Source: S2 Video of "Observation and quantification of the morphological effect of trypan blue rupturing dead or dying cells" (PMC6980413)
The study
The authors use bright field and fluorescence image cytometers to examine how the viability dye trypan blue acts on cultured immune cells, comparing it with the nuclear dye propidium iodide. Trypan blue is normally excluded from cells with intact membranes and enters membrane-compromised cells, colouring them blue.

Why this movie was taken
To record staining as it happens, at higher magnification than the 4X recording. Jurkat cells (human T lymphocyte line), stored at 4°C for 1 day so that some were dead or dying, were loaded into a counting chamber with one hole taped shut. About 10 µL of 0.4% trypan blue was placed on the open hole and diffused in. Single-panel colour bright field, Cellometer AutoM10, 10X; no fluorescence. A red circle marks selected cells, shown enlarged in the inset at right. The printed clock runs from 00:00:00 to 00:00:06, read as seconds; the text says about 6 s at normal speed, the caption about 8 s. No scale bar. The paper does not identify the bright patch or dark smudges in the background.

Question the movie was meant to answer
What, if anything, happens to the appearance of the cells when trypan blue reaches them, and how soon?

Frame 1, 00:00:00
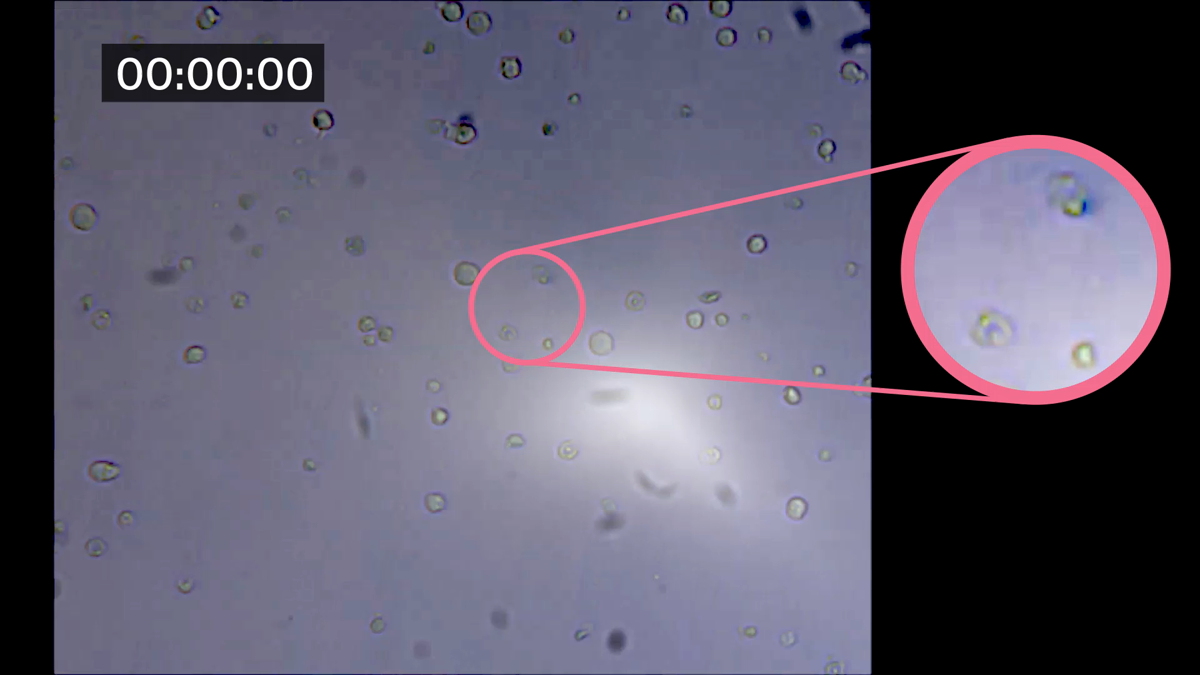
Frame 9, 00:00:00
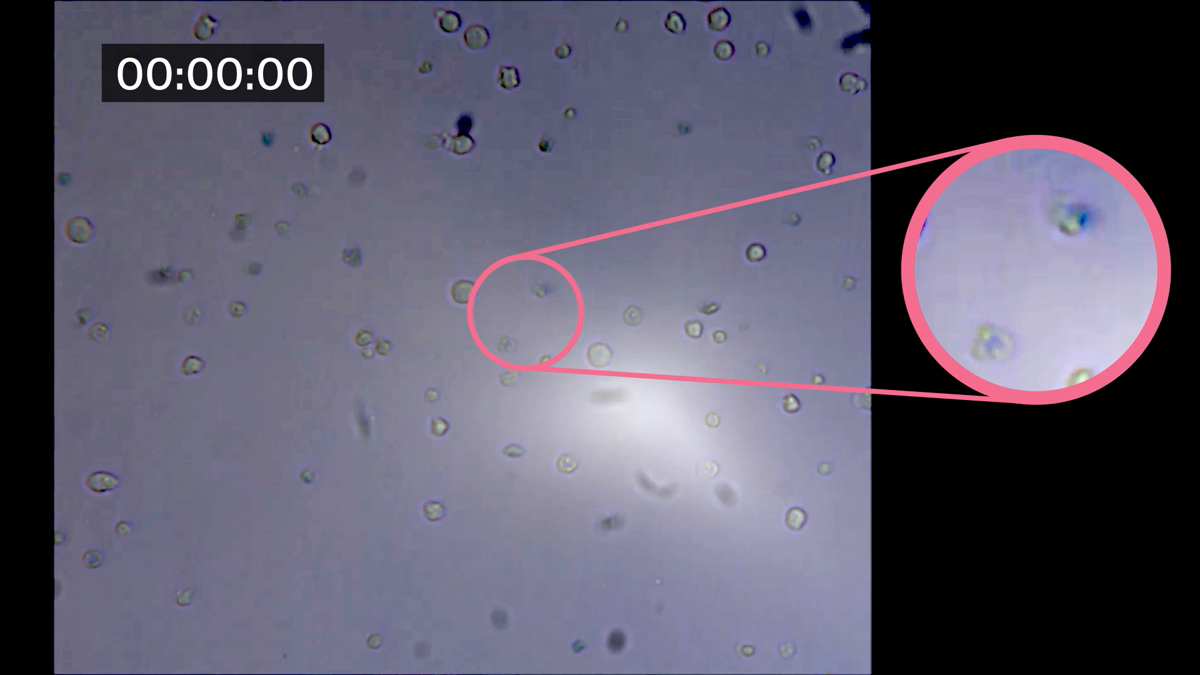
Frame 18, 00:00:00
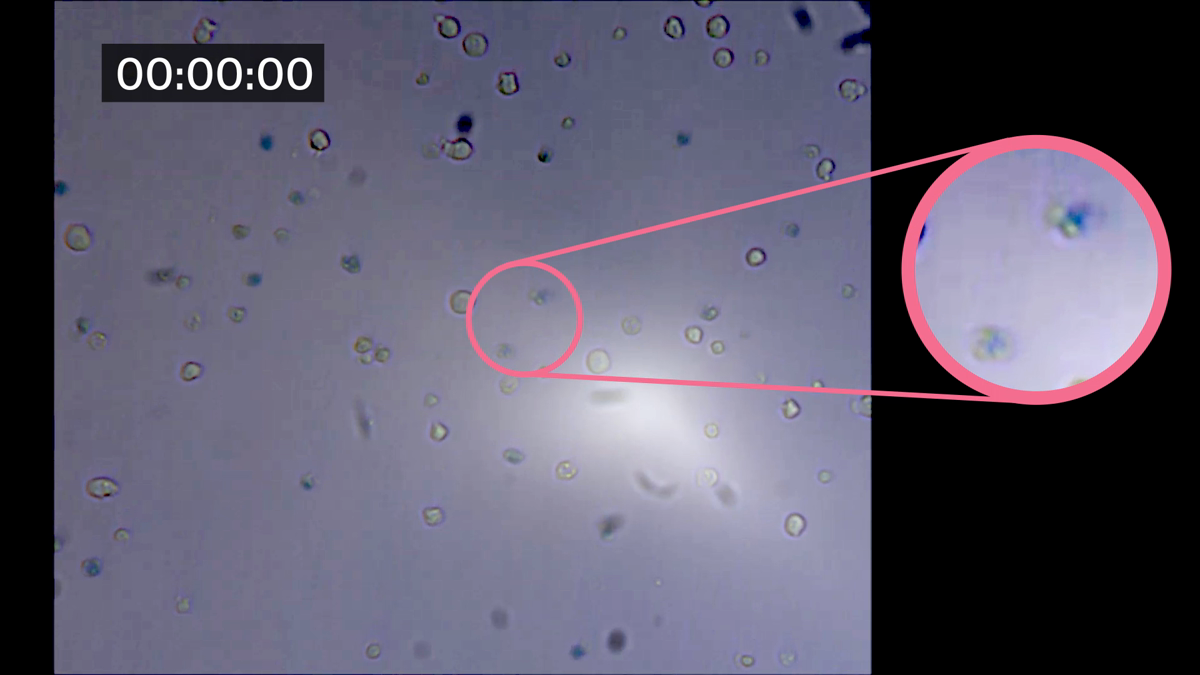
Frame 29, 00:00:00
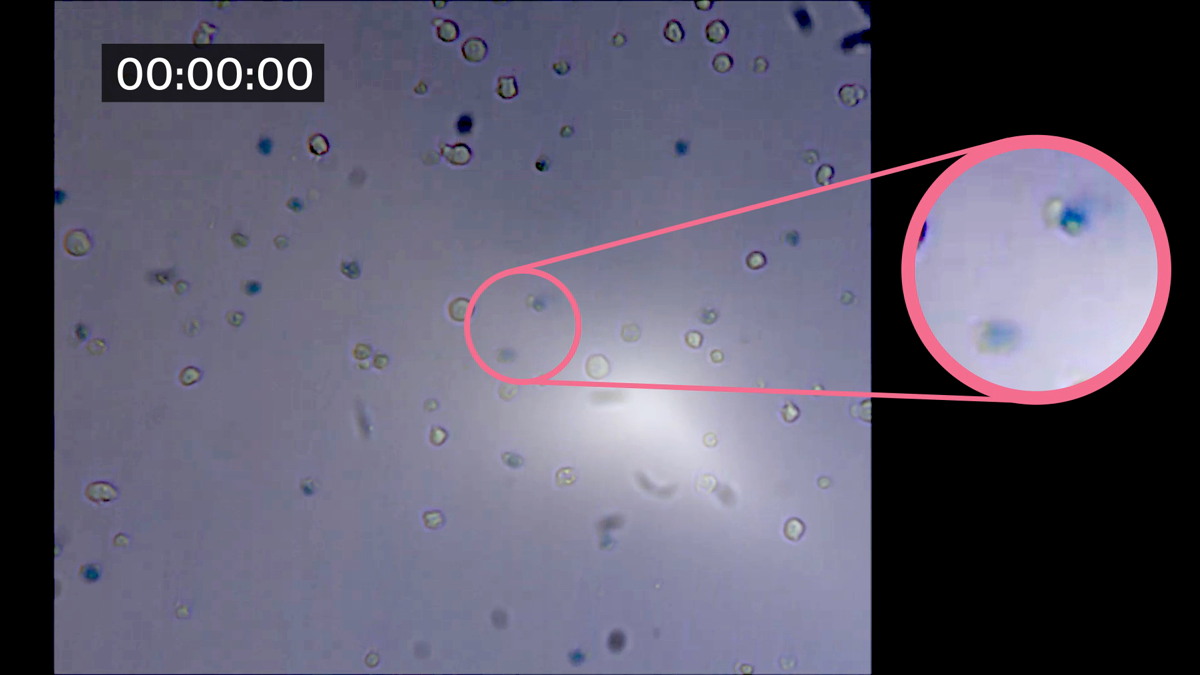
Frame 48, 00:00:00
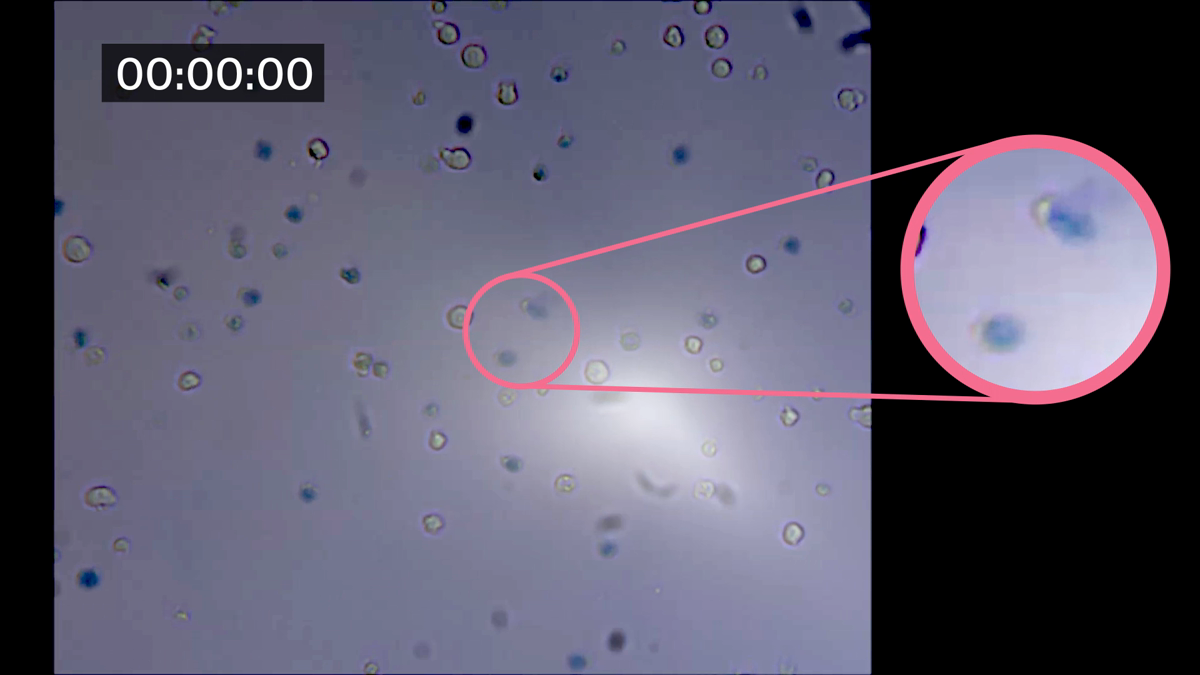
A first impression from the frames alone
The place of first dye binding predicts the place of rupture, and the contents leave in one direction. Frames: the irregular cell already has one small dark spot at its edge in frame 1. That spot gains dye while the other lobe stays pale. From about frame 43 the stained material stretches away from the pale lobe and becomes a cloud on that side only, while the lobe shrinks to a remnant. Inference: the membrane had one pre-existing weak point where dye-binding material, perhaps nucleus or a protein-rich bleb, was already exposed. Dye loading or hydration of that material then drove it out through the same opening. This would be polarised extrusion rather than whole-cell lysis. Alternatives are two adjoining bodies of which only one is leaky, or shear from the bulk flow drawing the cloud out.

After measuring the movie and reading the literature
Dyed material bulges from one side of cells
In one selected leaky T-line cell the side that was blue first is the side where a blue cloud later spread, across rather than along the drift; other cells picked for staining also show a blue mass beside a bright cap, but first dye did not reliably predict the side and the cause is untested.

First, what is missing. The claim needs a DNA label, a membrane label, a no-flow recording, a dye-free carrier and frames before dye arrives. None exists here. The one test that could be run across cells, whether first dye predicts exit side, came out mixed and is not claimed.

What is seen: in 1 of 1 circled irregular cell, a strong blue spot sits at the right edge in frame 1. Dye then fills a compact body, including a granule that was bright, by about frame 35. From about frame 40 that body loosens into an elongated cloud and a bright remnant stays at upper left. Dye lies between -26° and +8° of the bright remnant up to frame 40 and at -19° to -25° from frame 43. A faint early haze to the north-east does not fit that axis. The cloud lies about 70-85° from the drift.

Nineteen other stained cells, chosen by eye, were followed and 18 gave a late dye-versus-cap vector. Eight point clearly down, up or left. Ten point roughly right, and unstained live cells often show a rightward colour fringe too. Mean cosine with drift is -0.01, yet directions are not uniform (p 0.026). So one-sidedness is not explained by drift along the image, but the counted evidence for freely varying direction is 8 of 18.

First dye and final side agree in 13 of 16 cells with the bright body as reference (p 0.003). That test reuses the same body, and 8 of the 13 point right. With the whole-body centre for early dye, 7 of 17 agree (p 0.63). Among non-right cells the counts are 5 of 7 and 3 of 8. The second test also has a leaky mask. The rule is therefore unsupported, not disproved.

Other movies, by eye: ball and cap in one S5 PBMC and crescents in S3, where dye looks central first. Not seen in S1, S6 or S4.

The likeliest account, about 50%, is an eccentric nucleus that binds dye and swells. PI co-localisation fits, but nucleus and swelling are inferred. Two touching bodies remain possible for the circled cell.

The source paper is the only paper I opened. Its S3 Fig prints this same cell and its text notes membrane-like remnants. What is left is a modest set of direction measurements. Figs 1, 5, 6 and 8 stayed unopened because no tool calls remained.

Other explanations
1. Pre-existing weak point sets first dye and exit (about 12%). For: 1 of 1 circled cell; 13 of 16, p 0.003. Against: 7 of 17, p 0.63; the first test reuses the refractile body at both times and is fringe-biased; cells 28 and 32 fail both tests, 44 fails the first (116°), and 33, 46, 65, 72, 87 are over 110° off in the second. An eccentric nucleus would predict agreement too, without a hole.
2. Two adjoining bodies, one leaky (about 20% for the circled cell). For: more than one refractile lobe in frame 1. Not excluded without a membrane label. Against as a general account: the round second circled cell also forms a disc and crescent (cell 49), though its vector points right.
3. Shear or flow draws the cloud (about 8%). Against: axis about 70-85° from drift; mean cosine -0.01 over 18 cells, 0.02 over 17. For: directions are not uniform, and local fluid flow was not measured, so a sideways component is not excluded.
4. Optical fringe or oblique light. Can explain weak dye vectors and the rightward lean (10 of 18). Cannot make the strong spot, growing cloud, or caps in the other 8.
5. Screen capture or compression: peak absorbance drops from 174 to 109 between f46 and f48, so fine timing is unsafe.

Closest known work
Nearest opened: PMC6980413, the source paper, and the only paper opened. Same: this cell's rupture (S3 Fig), membrane-like remnants, DNA in diffuse objects. Left as new: only the direction measurements in this one movie (8 of 18 caps clearly not right; mean cosine with drift -0.01) and the mixed prediction test. Seen as search openings only, not opened: PMC10042736 and PMC12317086 (Padi4-dependent nuclear expulsion of apoptotic tumour cells; enzyme-dependent, not dye contact); PMC8769294 (trypan blue absorbance microscopy); PMC10657445 (NINJ1 and swelling). Checks gave nothing closer. The authors' ref 13 was not found in the search and not read, so novelty is not settled.

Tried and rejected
Flow along the drift as sole cause: not supported; sideways local flow untested. Pure optical artefact: cannot explain the circled cell or 8 of 18 caps, but contaminates the rest. General prediction of exit side: 13 of 16 but 7 of 17, not claimed. The second test is weak too: its strict dye mask still scores up to 1997 on live cell 14 and 1627 on live cell 5, above the maxima of stained cells 49 (481), 69 (822), 72 (942), 65 (1554) and 87 (1157); its late vector still uses the refractile body. So it fails to support the rule rather than disproving it. Tracking failed for 7 and 50 (dropped) and early frames of 41 and 87 (cut). Cells were picked by eye from montages with duplicates and live cells in the detection list. No blind scoring was done.

